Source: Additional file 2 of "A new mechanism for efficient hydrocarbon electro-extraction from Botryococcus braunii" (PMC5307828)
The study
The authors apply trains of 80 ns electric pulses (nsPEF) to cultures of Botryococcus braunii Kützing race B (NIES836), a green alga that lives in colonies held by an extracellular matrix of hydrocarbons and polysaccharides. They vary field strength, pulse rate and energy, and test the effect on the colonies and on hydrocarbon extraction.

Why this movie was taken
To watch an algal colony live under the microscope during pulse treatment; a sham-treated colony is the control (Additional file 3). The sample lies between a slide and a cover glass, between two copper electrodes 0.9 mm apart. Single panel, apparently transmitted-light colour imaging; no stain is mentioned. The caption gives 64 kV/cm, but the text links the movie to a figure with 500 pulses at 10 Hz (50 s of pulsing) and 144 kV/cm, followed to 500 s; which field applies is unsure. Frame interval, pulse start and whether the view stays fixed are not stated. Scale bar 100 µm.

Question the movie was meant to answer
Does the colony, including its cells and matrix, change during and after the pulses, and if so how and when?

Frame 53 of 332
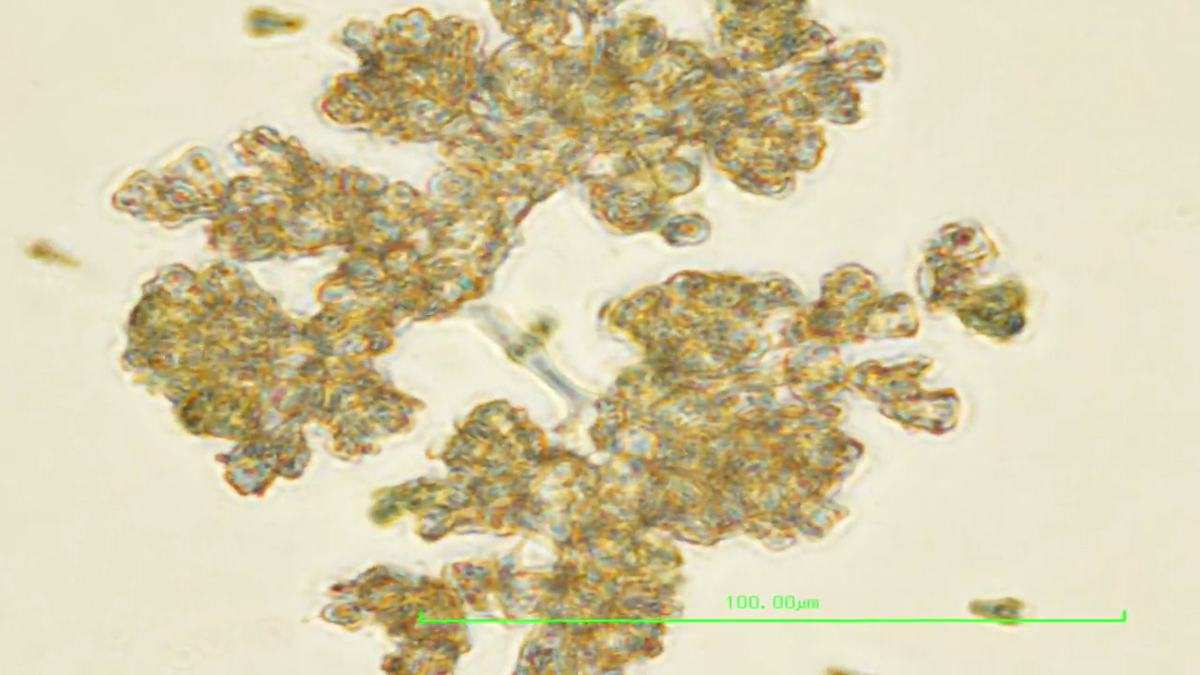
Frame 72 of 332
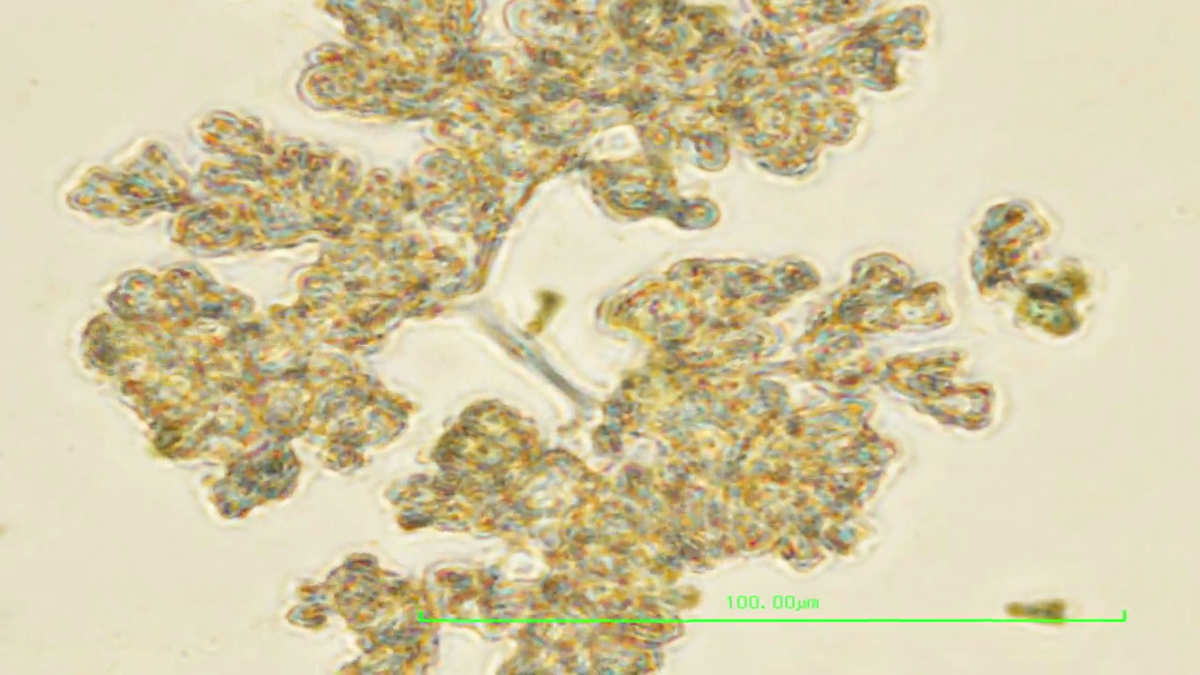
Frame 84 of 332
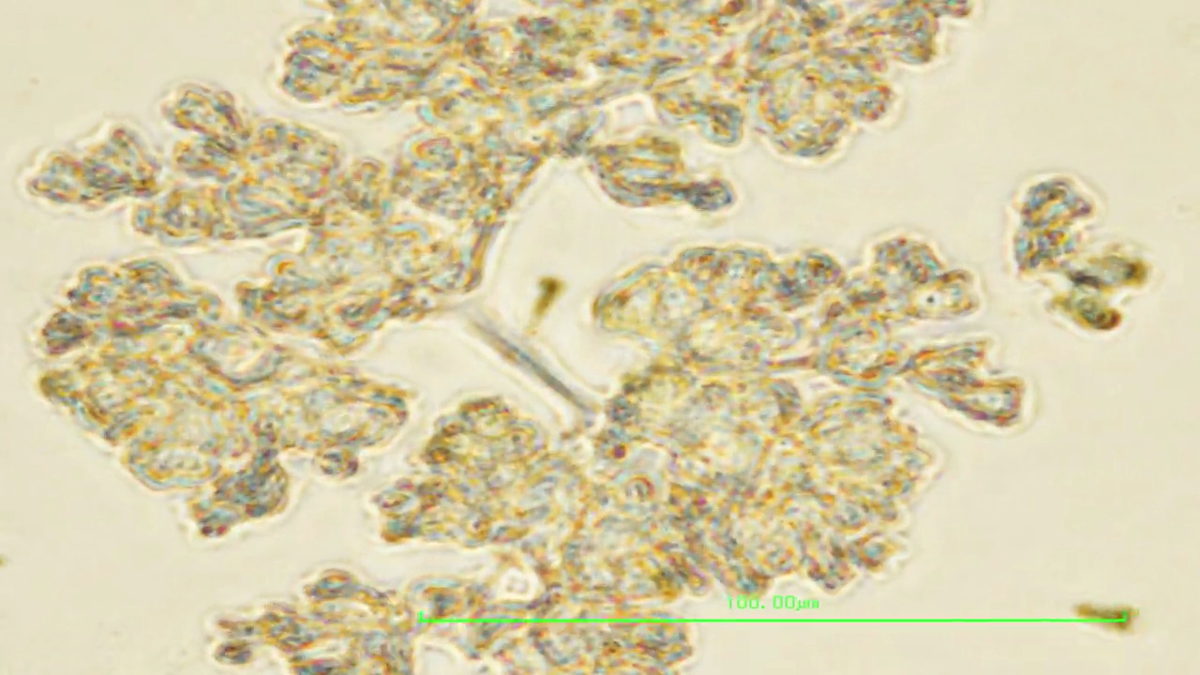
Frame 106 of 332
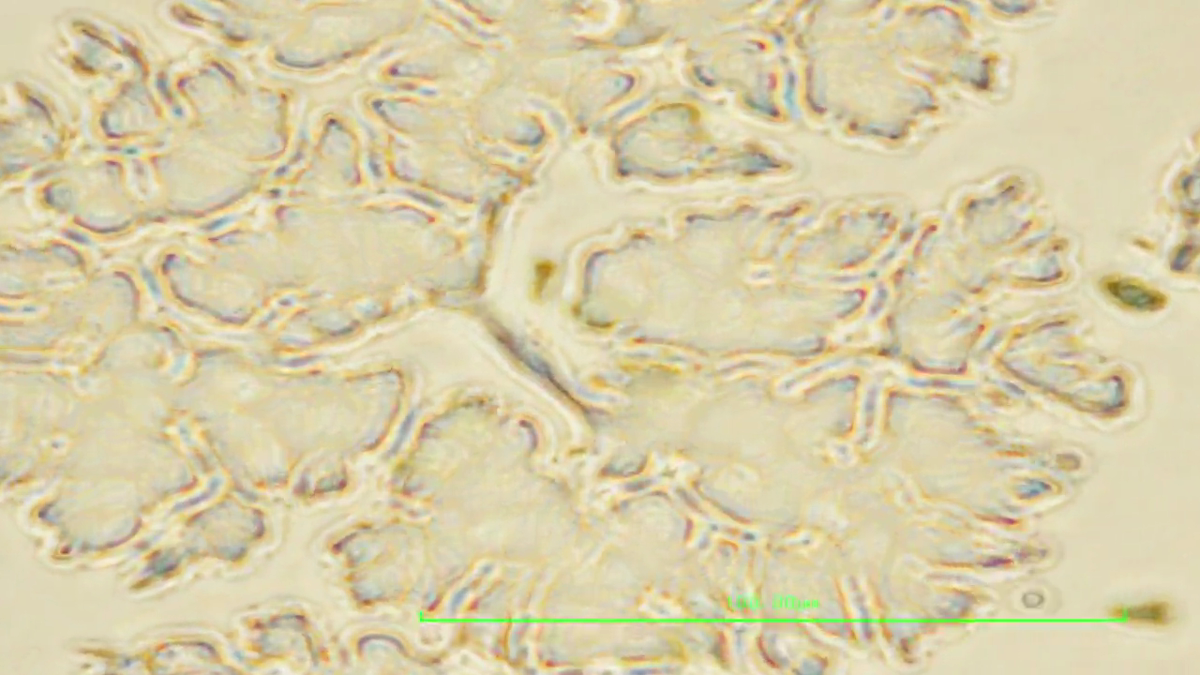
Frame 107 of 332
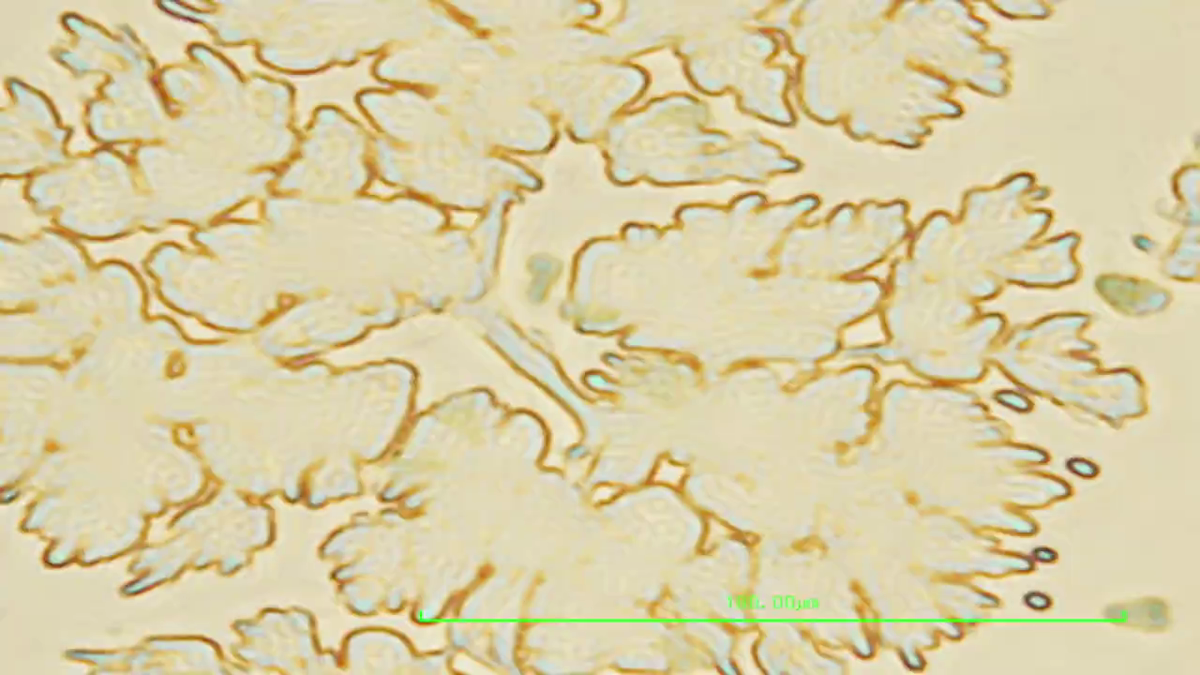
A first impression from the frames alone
Cell and cup outlines vanish inside lobes while margins stay defined; only scattered pigmented bodies remain. Seen: packed outlines are distinct at frame 86, faint at 95 and nearly gone at 105-106, before the refocus at 107, while lobe edges stay clear. Afterwards only about eight scattered sites hold greenish bodies. Established: race B cells sit in cups within a polymer matrix that holds the liquid hydrocarbon. Inference: cells may have ruptured; much of the colony may have been empty cups from the start, as the hollow margins at frame 1 suggest; or oil pressed into the cups may have matched the refractive index of their walls and hidden them optically while they were still present. The index-matching option would mean that apparent loss of structure is not loss of cells or walls. The notes report distinct cells after flattening in the sham, but the colonies were not matched.

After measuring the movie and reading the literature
Emptied algal colony turns clear when squashed flat
The outlines that fade inside this one pulse-treated algal colony are most likely emptied cell cups and oily matrix squashed flat under the cover glass, since few green cells could be seen in it before the fading and the matrix of the one untreated colony fades the same way while its cells stay visible.

Botryococcus cells sit in cups of wall material in an oily matrix. The first reader saw outlines inside the lobes vanish between frames 84 and 107 and asked whether cells burst, were already gone, or were hidden by oil. The deciding tests, chlorophyll fluorescence, a wall stain and a view before pulsing, do not exist for this colony, and there is one colony per condition.

The fading is real. Texture falls by 46-63% in 4 of 4 interior boxes between frames 84 and 106, against about 15% for the edges. The boxes are fixed in a spreading colony, so some of this is movement. The focus jump at frame 107 restores the margins but no cups. About nine coloured sites remain at the end, three of them bodies that had been outside the lobes; one group was followed from frame 84.

Most of what fades is probably not cells. About 10 of 14 rim cups that can be seen singly at frame 1 look hollow. The colony is brown, with about 1% of pixels greener than background against 30% in the sham. Three results weaken this. About 4 of the 14 cups hold coloured contents; the left lobe starts olive and loses two edge bodies between frames 40 and 60; and free cells are only weakly distinct in colour. So the colony was largely, not wholly, empty, and its dense interior cannot be judged.

The sham gives the strongest test. Its cell-free core also turns from rough to smooth in 3 of 3 boxes, while 8 of 8 cells followed from frame 140 to 170 keep outline and colour. Flattening alone can therefore erase matrix and wall detail without hiding or destroying cells.

The paper supplies the setting. The colony was pulsed earlier in a cuvette, mounted, and filmed at 10 s per frame; cover-glass pressure pushed out oil; the authors report no cells left in this colony and all visible in the sham. The main text's link to the live 144 kV/cm series is misleading. Frames 84-107, about 230 s at the stated rate, are not a response during pulsing.

I put 80% on cups mostly empty by frame 84 being pressed into an even film, 8% on rupture, 7% on cells leaving during the squeeze, 3% on focus and 2% on hidden intact cells. Water displacement, wall fate and the pulses as cause of emptying are untested. Compression expelling oil is known, as is the anatomy. What is left is small: the fading is undescribed, and a few bodies remain, against the text.

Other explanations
1. Cells rupture or lose pigment during frames 84-107: about 8%. For: few bodies remain and the interior is unresolved beforehand. Against: no green excess at 84, the left-right colour difference was gone by 76, one cell group survives the same squeeze, pulses ended before filming. No dye test.
2. Intact cells hidden by index matching with oil: about 2%. Against: matching cannot hide pigment; 8 of 8 sham cells remain visible in clear film.
3. Cells leave or slide out of view during the squeeze itself: about 7%. For: the colony overflows the frame, and some bodies did leave the left lobe between frames 40 and 60. Against: I saw no wave of free cells at 84-107, but did not track them.
4. Focus artefact only: about 3%. Against: gradual over 20 frames, and the refocus restores margins, not cups.
Sub-question, not a rival: walls may persist unseen, thin out or merge; about 60% persist, undecidable without a stain. Whether pulses emptied this colony, or it was naturally sparse, is also untested here.

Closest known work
Nearest: PMC5307828 (opened, source). Same movie, same conclusion on cells leaving and pressure expelling oil; it does not describe cup outlines fading or leftover bodies.
PMC3682974 (opened in passages): droplets extruded from the matrix are seen when colonies are compressed under a cover glass. Same squeeze; no pulses, no optical fading.
PMC3855424 (opened in passages): race B colonies gently compressed and stained; lipid-rich matrix and layered outer walls around cell bases. Same anatomy; no pulses or emptied colonies.
Weiss et al. 2012 (PMC3536293, seen only in a reference list): not returned by search, not opened.
Left as new: only the description and timing of the fading, and about six bodies remaining in or at lobes.

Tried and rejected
A thresholded chlorophyll mask and blob count picked up coloured fringes in the treated movie and are not used as cell counts; taken at face value the chlorophyll mask rises from 0.3% to 2.7% of the field between frames 84 and 123 and the blob count falls 63 to 14 between 123 and 332. G/R maps are dominated by lateral colour fringes after frame 84. Colour as a decisive test: downgraded, since free bodies clear of the colony through frame 60 span -0.028 to +0.011 against -0.05 to -0.04 in the colony, and by 84-95 they overlap it. 'Empty from the start' without qualification: dropped after checks. Focus as the cause: rejected.

